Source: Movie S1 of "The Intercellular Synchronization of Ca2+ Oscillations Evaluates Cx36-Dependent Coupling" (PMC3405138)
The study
The authors work with MIN6 cells, an insulin-producing line used as a model of pancreatic β-cells, whose cell-to-cell channels are made of Cx36. They develop a calcium imaging assay, meant to assess coupling between cells without microinjection and to screen drugs.

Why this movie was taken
It is an example of the raw recordings behind the assay. It shows one cluster of living wild-type MIN6 cells, with no test drug mentioned, stimulated with 20 mM glucose and 15 mM TEA (tetraethylammonium). The cells are loaded with Fluo-3, a calcium dye (green, brighter when cytosolic calcium rises). Single panel, no printed clock or scale bar. The text cites this movie for automated widefield recordings (10× objective, 75 time points, 1 s apart), but the file has 63 frames and shows one cluster, so its exact frame interval and magnification are unsure.

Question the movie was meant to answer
How does the calcium signal of each cell behave over time during stimulation, and how do the cells of one cluster compare with each other?

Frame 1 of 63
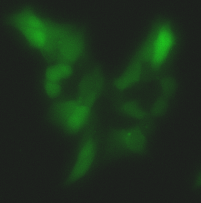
These MIN6 cells form a small cluster in which each cell can fire its own calcium signal and may share it with its neighbours. In β-cells generally, glucose metabolism raises ATP/ADP and closes KATP channels. The membrane then depolarizes, and calcium entering through voltage-gated channels triggers insulin secretion. TEA blocks the voltage-gated and calcium-activated potassium channels that repolarize the membrane, so it should enlarge each calcium rise. Cx36 channels pass current between touching cells, so one cell's depolarization can recruit the next. If coupling works, Fluo-3 should rise and fall nearly together across the cluster; uncoupled cells would drift out of step.

Here about a dozen cells lie in a loose, branching group with gaps, many apparently in contact, though Cx36 itself is not labelled. Their Fluo-3 signal is uneven: an elongated cell at the edge is brightest, another peripheral group is moderately bright, and several cells deeper in the cluster are dim. This might reflect different calcium levels, but Fluo-3 brightness also depends on dye loading and cell thickness, so one frame cannot rank the cells. Nor can it show whether they are resting or between calcium rises. Each cell's change from its own baseline will be the informative measure.

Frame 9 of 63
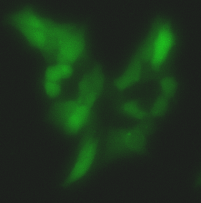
Most of the cluster fires brief calcium rises together. Fluo-3 falls from frame 1 to 4, so the first frame probably caught cells at or just after an earlier rise. It jumps across the left branch, the lower elongated cell and the right-edge pair at frame 5, decays through frame 8, and jumps again at frame 9. Both jumps take one frame and the decay takes about three. This fits a burst of voltage-gated calcium entry, probably prolonged by TEA, followed by slower clearance through pumps and buffers.

Participation varies: the bright elongated cell barely responds at frame 5 and its inner neighbour only weakly, but both join at frame 9. The cell with a bright speck gains only about 10%, much of which could be blurred light from its neighbours. A separate cell at the field edge brightens to frame 3 and then fades while the cluster fires, which argues against lamp flicker.

Such shared, repeated onsets, even in dim cells, suggest electrical coupling, probably through Cx36, with recruitment differing from one event to the next. These two onsets are too abrupt to show which cell leads, and synchrony alone does not identify the channel.

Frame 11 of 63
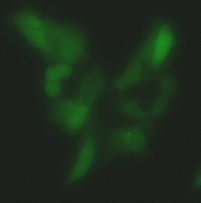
The cluster is now clearing calcium together after the shared rise at frame 9. Fluo-3 falls in all the cells that took part through frames 10 and 11, as expected once voltage-gated entry slackens and pumps and buffers remove calcium. The pace differs at frame 10: the outermost left cell has kept about four fifths of its gain, the bright cell of the left branch and the lower elongated cell about 70%, but the dim central cell and the small inner cell only about 40%. By frame 11 nearly all are close to their own baselines, so the brightness that remains in the left branch and the bright elongated cell is mostly resting dye signal. Cells can therefore share an onset yet clear at somewhat different speeds.

Two cells behave differently. The speck-bearing cell keeps its small gain at frame 10 while the area beside it fades, and drops only at frame 11. The separate edge cell, with no visible contact with the cluster, brightens as the cluster dims. That opposite course argues against a lamp or bath change driving every cell alike, and it fits synchrony depending on contact, although one isolated cell is thin evidence.

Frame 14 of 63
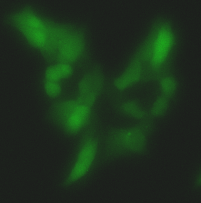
The cluster fires a third shared calcium rise, and this time the cells do not all start together. Calcium is still low through frame 12. At frame 13 Fluo-3 jumps in the inner neighbour of the bright elongated cell and rises in the dim central cell of the left branch, with a smaller gain in the bright cell touching its lower end. Only at frame 14 do the outer left branch, the lower elongated cell and the right-edge pair jump, while the inner neighbour stays at its level and gains no more. So an order can sometimes be resolved even at this sampling.

Early inner cells may have reached threshold first and passed depolarizing current outward, probably through Cx36. Equally, they may have fired independently just before the common event; the order alone cannot decide.

Onsets at frames 5, 9 and 14 suggest a roughly regular cycle of excitation and recovery. The speck-bearing cell again gains only slightly, and the separate edge cell dims as the cluster brightens, so it remains out of step.

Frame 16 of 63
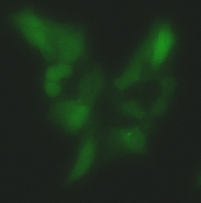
The cluster is recovering from its third shared calcium rise. Most of the Fluo-3 fall in the right-edge pair and the lower elongated cell comes in the first frame after the peak, with a smaller drop to frame 16. Such a decelerating decay fits calcium entry stopping soon after the peak, while pumps and exchangers remove calcium fastest when it is highest. The left branch dims in the same way. The bright elongated cell changes least, but it had risen by only about a quarter, so it has little calcium to clear, and its high remaining brightness is mainly resting dye signal.

The speck-bearing cell keeps the small gain it made with the cluster: its body hardly changes from frame 14 to 16 while the dim area beside it fades. It may clear a small load slowly, or hold a slow calcium change of its own, but the signal is too small to choose. The separate edge cell keeps dimming, now in the same direction as the cluster, but its decline began before this peak, so the overlap need not mean shared timing.

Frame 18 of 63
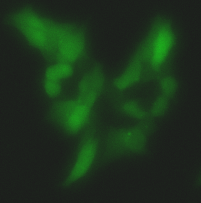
The cluster fires a fourth shared calcium rise. Calcium keeps falling through frame 17, then Fluo-3 jumps within one frame across the left branch, the lower elongated cell, the bright elongated cell and its inner neighbour, the small inner cell and the right-edge pair. With onsets at frames 5, 9, 14 and 18, the cells recharge every four to five frames. Probably the membrane repolarizes and its channels recover, then the glucose-driven depolarization brings the coupled group back to threshold.

The inner neighbour and the dim central cell, which led at frame 13, show no head start at frame 17. They are therefore not fixed leaders at this sampling; the initiating site may shift, or the spread may be too fast to see.

The speck-bearing cell gains slightly in the same frame as the cluster, no more than blurred light from its neighbours could add. The separate edge cell stays at its low level during this rise, again consistent with synchrony depending on contact.

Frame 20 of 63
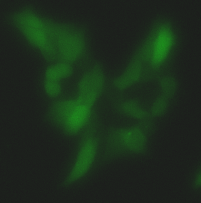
Most of the cluster is clearing calcium from the fourth shared rise, but part of it is already firing again. Fluo-3 falls almost everywhere at frame 19 and keeps falling in the outer left branch, the bright elongated cell and its inner neighbour. The dim central cell of the left branch instead dims at frame 19 and rebounds at frame 20, along with the bright cell touching its lower end. This small group has probably regained threshold early, while its neighbours are still recovering or receive too little current to fire. The central cell also rose early at frame 13, so it may be a recurrent early firer, though it had no visible lead at frame 18. The inner neighbour does not join it now, so the two need not act as one pacemaker.

The separate edge cell brightens through both frames as the cluster dims, its second rise out of step. This strengthens the case that it runs on its own rhythm, and argues against a stimulus shared through the bath setting the timing.

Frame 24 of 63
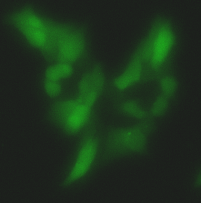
The cluster fires a fifth shared calcium rise, and the inner neighbour of the bright elongated cell again goes first. Its Fluo-3 jumps at frame 23 while most of the rest stays low; at frame 24 it climbs further as the left branch, lower elongated cell, bright elongated cell and right-edge pair follow. It also led at frame 13, so it may be more excitable, probably passing current to its neighbours, though firing first does not prove it triggers them. The dim central cell has no head start at this rise.

The early firing at frame 20 did not stay local: the right-edge pair, the inner neighbour and the small inner cell brighten weakly at frame 21, while the outer left branch does not, before nearly all cells dim at frame 22. This looks like an incomplete recruitment. It may have left channels partly refractory, explaining the longer six-frame wait since frame 18.

The speck-bearing cell gains slightly as the cluster fires. The separate edge cell, high since frame 20, dims at frame 24, still out of step.

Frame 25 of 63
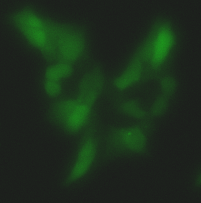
The cluster is clearing calcium from its fifth shared rise, with nearly all the participating cells dropping in Fluo-3 together within one frame. The dim central cell, the lower elongated cell, the right-edge pair and the small inner cell lose about four fifths or more of their gain at once. The outermost left cell keeps about half of it, as do, roughly, the bright elongated cell and its inner neighbour. The outermost left cell was also the slowest after frame 9, so this part of the ranking probably reflects a stable difference in calcium load or clearance rather than chance.

The speck-bearing cell stands out because it barely fades as the dim area beside it falls. It gained slightly with the cluster at frame 24 and now keeps nearly all of it; nearby empty areas do lose their blurred light, so this persistence is probably its own. It also held its signal after the third rise. It may clear calcium slowly, or carry a slow rise of its own. The separate edge cell keeps fading.

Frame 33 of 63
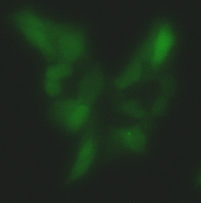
The cluster fires a sixth shared calcium rise, then a partial one that passes between groups. Fluo-3 stays low to frame 27, jumps at frame 28 across the left branch, lower elongated cell, inner neighbour and right-edge pair, and drops at frame 29. The bright elongated cell shows no gain.

At frame 30 the dim central cell, the bright cell at its lower end, the lower elongated cell and the small inner cell fire again, with a weaker rise in the right-edge pair, while the outer left branch does not respond. At frame 31 the bright elongated cell, silent at frame 28, jumps by more than half, its inner neighbour gains a little, and the central group is already fading. The central pair also rebounded two frames after the fourth rise, so these cells probably recover faster. Their current may bring rested neighbours to threshold and fail in those that have just fired. Calcium is low again at frames 32 and 33, a longer wait for the outer left branch.

The speck-bearing cell gains at frame 28, holds at frame 29, gains again at frame 30, then falls. The separate edge cell brightens at frames 29–30, roughly ten frames after its last rise, consistent with a slower rhythm of its own.

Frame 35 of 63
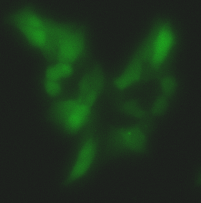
The cluster fires a seventh shared calcium rise, this time in two steps, first on the right side and then in the left branch. At frame 34 Fluo-3 jumps in the bright elongated cell, its inner neighbour, the right-edge pair, the small inner cell and the lower elongated cell, and in the dim central cell. The outer left branch gains little until frame 35, when it brightens strongly along with the bright cell below the central cell, while the bright elongated cell and small inner cell are already dimming.

Depolarizing current probably spread from the right side and took time to bring the left branch to threshold, though independent firing could give the same order. Longer rest does not explain who leads: the bright elongated cell fired only three frames earlier and the lower elongated cell four frames earlier, yet both rise before the outer left branch, which last fired at frame 28.

The speck-bearing cell gains only slightly over both frames, and the separate edge cell fades.

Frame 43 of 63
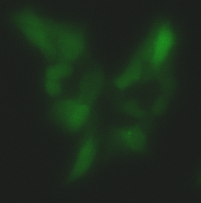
The cluster fires an eighth shared calcium rise, then a strong partial one that leaves out the outer left branch. After a fall through frames 36 and 37, Fluo-3 jumps at frame 38 in the left branch, lower elongated cell, right-edge pair and bright elongated cell, with a smaller gain in the inner neighbour, just three frames after the left branch last peaked. At frame 41 the dim central cell, the bright cell at its lower end, the lower elongated cell, the bright elongated cell, the inner neighbour and the right-edge pair all fire again, several as strongly as in shared rises. The outer left branch keeps clearing calcium. At frame 42 all these cells fade except the inner neighbour, which stays high for one more frame; by frame 43 the cluster is low.

The central group, lower elongated cell and right-edge pair also fired without the outer left branch at frame 30. Calcium here spans most of the cluster, so weak firing elsewhere does not explain the failure. The outer left branch may still have been refractory, or the current reaching it too weak.

The separate edge cell brightens from frame 37, before the cluster does, to a small peak at frame 38. With its rises near frames 11, 20 and 30 this keeps a slow rhythm, so the overlap is probably coincidence. The speck-bearing cell gains slightly at frame 41.

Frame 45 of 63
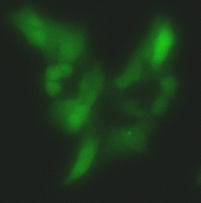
The cluster fires a ninth shared calcium rise after resting through frame 44. At frame 45 Fluo-3 jumps within one frame in the whole left branch, including the dim central cell, and in the lower elongated cell, the right-edge pair, the bright elongated cell and its inner neighbour, with no visible leader. The small inner cell gains only weakly.

The bright elongated cell, the inner neighbour and the central group all fired at frame 41 and fire again four frames later, so they keep roughly the usual recharge time. The outer left branch, which skipped frame 41, waited seven frames and joins now. The long interval therefore belongs to the outer left branch rather than to the whole cluster: it seems to miss a beat that the others take. It may recover more slowly, or receive less current; neither is measured here.

The speck-bearing cell gains about 13% as the area beside it brightens several times as much, part of it probably blurred light. The separate edge cell begins to brighten in this same frame, about eight frames after its last onset, so one shared onset does not show that it follows the cluster.

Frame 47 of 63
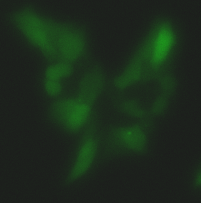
The cluster is clearing calcium from its ninth shared rise, and no cell fires early this time. Fluo-3 falls through frames 46 and 47 in the left branch, lower elongated cell and bright elongated cell. The right-edge pair and dim central cell again fade almost to background, while the bright elongated cell stays brightest, mostly through its resting dye signal. The small inner cell, which gained only weakly, has little to lose.

The speck-bearing cell holds its small gain at frame 46 while the area beside it fades, then falls back at frame 47. It also lagged in falling after the peaks at frames 9, 14, 24 and 28, so its signal decays later than its neighbours' rather than rising after them. Slow clearance of a small load would give this; late recruitment is not needed.

The separate edge cell keeps brightening through both frames, eight or nine after its last rise, while the cluster dims. It keeps its own period, so its overlaps with the cluster at frames 38 and 45 were probably coincidence.

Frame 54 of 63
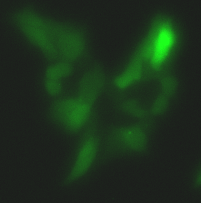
The cluster fires a tenth shared calcium rise, then splits into local events. The inner neighbour brightens by about a third at frame 48 and fades at frame 49, just as Fluo-3 jumps in the whole left branch, and more weakly in the lower elongated cell and the right-edge pair. The bright elongated cell hardly joins.

By frame 51 calcium is low again. At frame 52 the dim central cell, the bright cell at its lower end, the lower elongated cell, the right-edge pair and the inner neighbour fire again without the outer left branch, repeating the partial events of frames 30 and 41. This supports faster recovery in that subgroup.

The bright elongated cell starts to rise at frame 52, climbs strongly at frame 53 and peaks at frame 54, its largest rise so far, with the inner neighbour climbing alongside while the central pair fades. Having hardly joined at frame 49, it may have recovered more excitability, with current from its neighbours helping it over threshold. Calcium entry here outlasts its clearance for three frames, probably a long burst rather than one brief spike. At frame 54 the right-edge pair rises a second time, and the separate edge cell has been brightening since frame 53, about eight frames after its last onset.

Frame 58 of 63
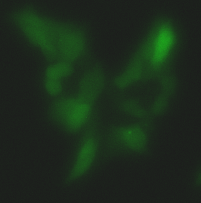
The cluster fires an eleventh shared calcium rise, then clears it. At frame 55 Fluo-3 rises in the outer left branch about as much as in its previous rise, and more modestly in the dim central cell, the bright cell below it and the lower elongated cell. The right-edge pair is already high. The bright elongated cell and its inner neighbour, which peaked at frame 54, are dimming. As at frame 35, the right side leads, probably passing current leftward. At frame 41 the right side and central group fired without the outer left branch, so that branch's readiness probably decides whether an event spreads to it, though independent firing remains possible.

Fluo-3 then falls throughout to frame 58. The bright elongated cell needs the whole interval to clear its load, longer than after its one-frame rises, as expected if prolonged entry left it with more calcium.

The separate edge cell is high from frame 54 to 56, keeping its slow rhythm, so its overlap with the cluster is probably chance again. The speck-bearing cell gains at frame 55 while the right-edge cells nearest it fade, ending a slow climb since frame 51, then declines to frame 58. This is the clearest sign of slow calcium change of its own.

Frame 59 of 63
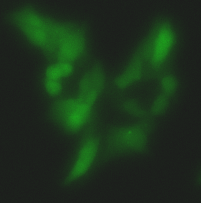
The cluster fires a twelfth shared calcium rise, four frames after the eleventh, so its usual recharge time returns. Fluo-3 jumps within one frame through the whole left branch, including the dim central cell, and in the lower elongated cell and the right-edge pair, with smaller gains of about a third in the inner neighbour and the small inner cell. No leader is visible, so any spread of current is too fast to resolve here.

The bright elongated cell does not join and dims slightly. It was high at frame 54, and its large, three-frame rise may have left it refractory for longer. Elapsed time alone is a poor explanation, because that cell fired at frame 41 and again at frame 45. The inner neighbour, high at the same time, does respond, so the two recover separately. The right-edge pair fires without the elongated cell, so it does not depend on its firing.

The speck-bearing cell gains slightly as the area beside it brightens much more, part of it probably blurred light. The separate edge cell fades and again fails to follow the shared rise.

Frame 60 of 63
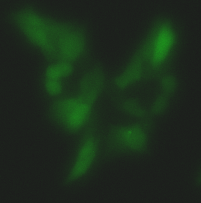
The cluster is clearing calcium from its twelfth shared rise, and the cells that fired together are also falling together. Fluo-3 loses about three quarters or more of its gain within one frame through the whole left branch, the lower elongated cell and the right-edge pair, so voltage-gated entry probably ended almost at once and pumps and exchangers now dominate. The dim central cell is back at its baseline, while the bright cell below it keeps a quarter of its gain, so clearance still differs somewhat between touching cells.

The inner neighbour and the small inner cell, which joined with smaller gains, also drop close to baseline. The bright elongated cell fades further although it skipped this rise; it is back near its own low level and still the brightest cell, so much of its signal is dye loading or thickness rather than fresh calcium.

The speck-bearing cell falls with the others this time, losing most of its gain, so its slow decay is not constant. The separate edge cell stays faint.

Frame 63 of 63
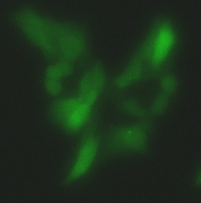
The cluster fires again in sequence, but only part of it has joined when the recording ends. Calcium keeps falling through frame 61. At frame 62 Fluo-3 jumps in the bright elongated cell, which skipped the twelfth rise, and in its inner neighbour, which joined it only partly; both had probably recovered excitability. At frame 63 they fade as the dim central cell, the bright cell at its lower end, the lower elongated cell and the right-edge pair rise strongly. The central cell and the bright cell below it had already brightened at frame 62, as expected if depolarizing current was reaching them, though independent firing remains possible.

The outer left branch stays low. It last fired four frames ago, an interval after which it has often fired, so elapsed time alone does not set its readiness; weaker coupling or excitability may contribute. The responders match the subgroup of frames 30, 41 and 52. Since frame 20 the outer left branch has joined two of this subgroup's firings and missed the third in turn, and a miss now would fit that pattern, but it could still follow one frame later, as at frame 35.

The separate edge cell brightens over frames 62–63, nine frames after its last onset and so on its own rhythm. The speck-bearing cell gains only slightly.

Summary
In MIN6 cells, glucose metabolism should close KATP channels and depolarize the membrane, while TEA slows repolarization. Calcium then enters through voltage-gated channels, and junctional current can recruit neighbours. In this cluster most cells fire repeated calcium rises: Fluo-3 usually jumps within a frame and decays over about three, as expected if entry is brief and pumps and buffers clear the load.

Twelve broadly shared rises appear, near frames 5, 9, 14, 18, 24, 28, 34–35, 38, 45, 49, 55 and 59, three to seven frames apart (about 3–7 s if frames are 1 s apart, which is unsure). Between them, partial events leave out the outer left branch: a weak one at frames 20–21, and stronger ones at frames 30–31, 41 and 52–54. The last event, at frames 62–63, is still incomplete. The central cells, the bright cell below them and the right-edge pair therefore fire about every two to five frames, usually three or four, more often than the outer left branch. The bright elongated cell and its inner neighbour sometimes lead and sometimes skip. The separate edge cell follows a slower rhythm. The speck-bearing cell shows only small gains, roughly in step with the cluster, often slow to fall. Activity persists to the end, so the cluster is excitable and only partly synchronized.

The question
The movie answers it partly. Each participating cell's calcium oscillates, and most cells rise together, clearly at frames 9, 18, 45 and 59, although amplitude, decay and participation differ. Synchrony is incomplete: right-side cells precede the left branch at frames 34–35, the right and central cells fire without the outer left branch at frame 41, and the bright elongated cell peaks at frame 54 while that branch is low; at frame 63 the outer left branch stays behind the central cells. The separate edge cell does not follow, and the speck-bearing cell's gains are too small to separate fully from its neighbours' blurred light.

This pattern fits electrical coupling; in mouse islets, removing Cx36 reduces calcium synchrony (PMC10803032). Without a Cx36 blocker or Cx36-deficient cells, however, this movie cannot show that Cx36 causes it. Coarse, uncertain timing also limits conclusions about who leads.

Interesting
1. From frame 18, the outer left branch joins two firings of the central subgroup and misses the third, five times in succession (misses at frames 20, 30, 41, 52 and 63, the last cut off by the end). Its longer intervals are thus missed beats, not a pause of the whole cluster. Slower recovery or weak junctional current into that branch could cause this. The pattern is fairly clear; the cause is a guess. Faster voltage imaging, with the branch stimulated at set delays after a shared rise, would test it.

2. The separate edge cell rises about every nine frames (seven to ten), each rise lasting several frames, with no fixed timing relative to the cluster. Contact may speed and shorten the rhythm, or this cell may simply differ. Confidence is low with one cell, whose contacts outside the field are unseen. Compare many isolated and clustered cells, with and without Cx36.

3. The bright elongated cell and its inner neighbour, and the central subgroup, behave as separate groups with changing leadership. Recovery or coupling strength may differ between them; in islets, intrinsic cell properties predicted synchronized subgroups better than junctional coupling did (PMC10803032). Confidence is moderate for the grouping and low for the mechanism. Paired recordings of junctional conductance, plus silencing one group optically, would separate these explanations.

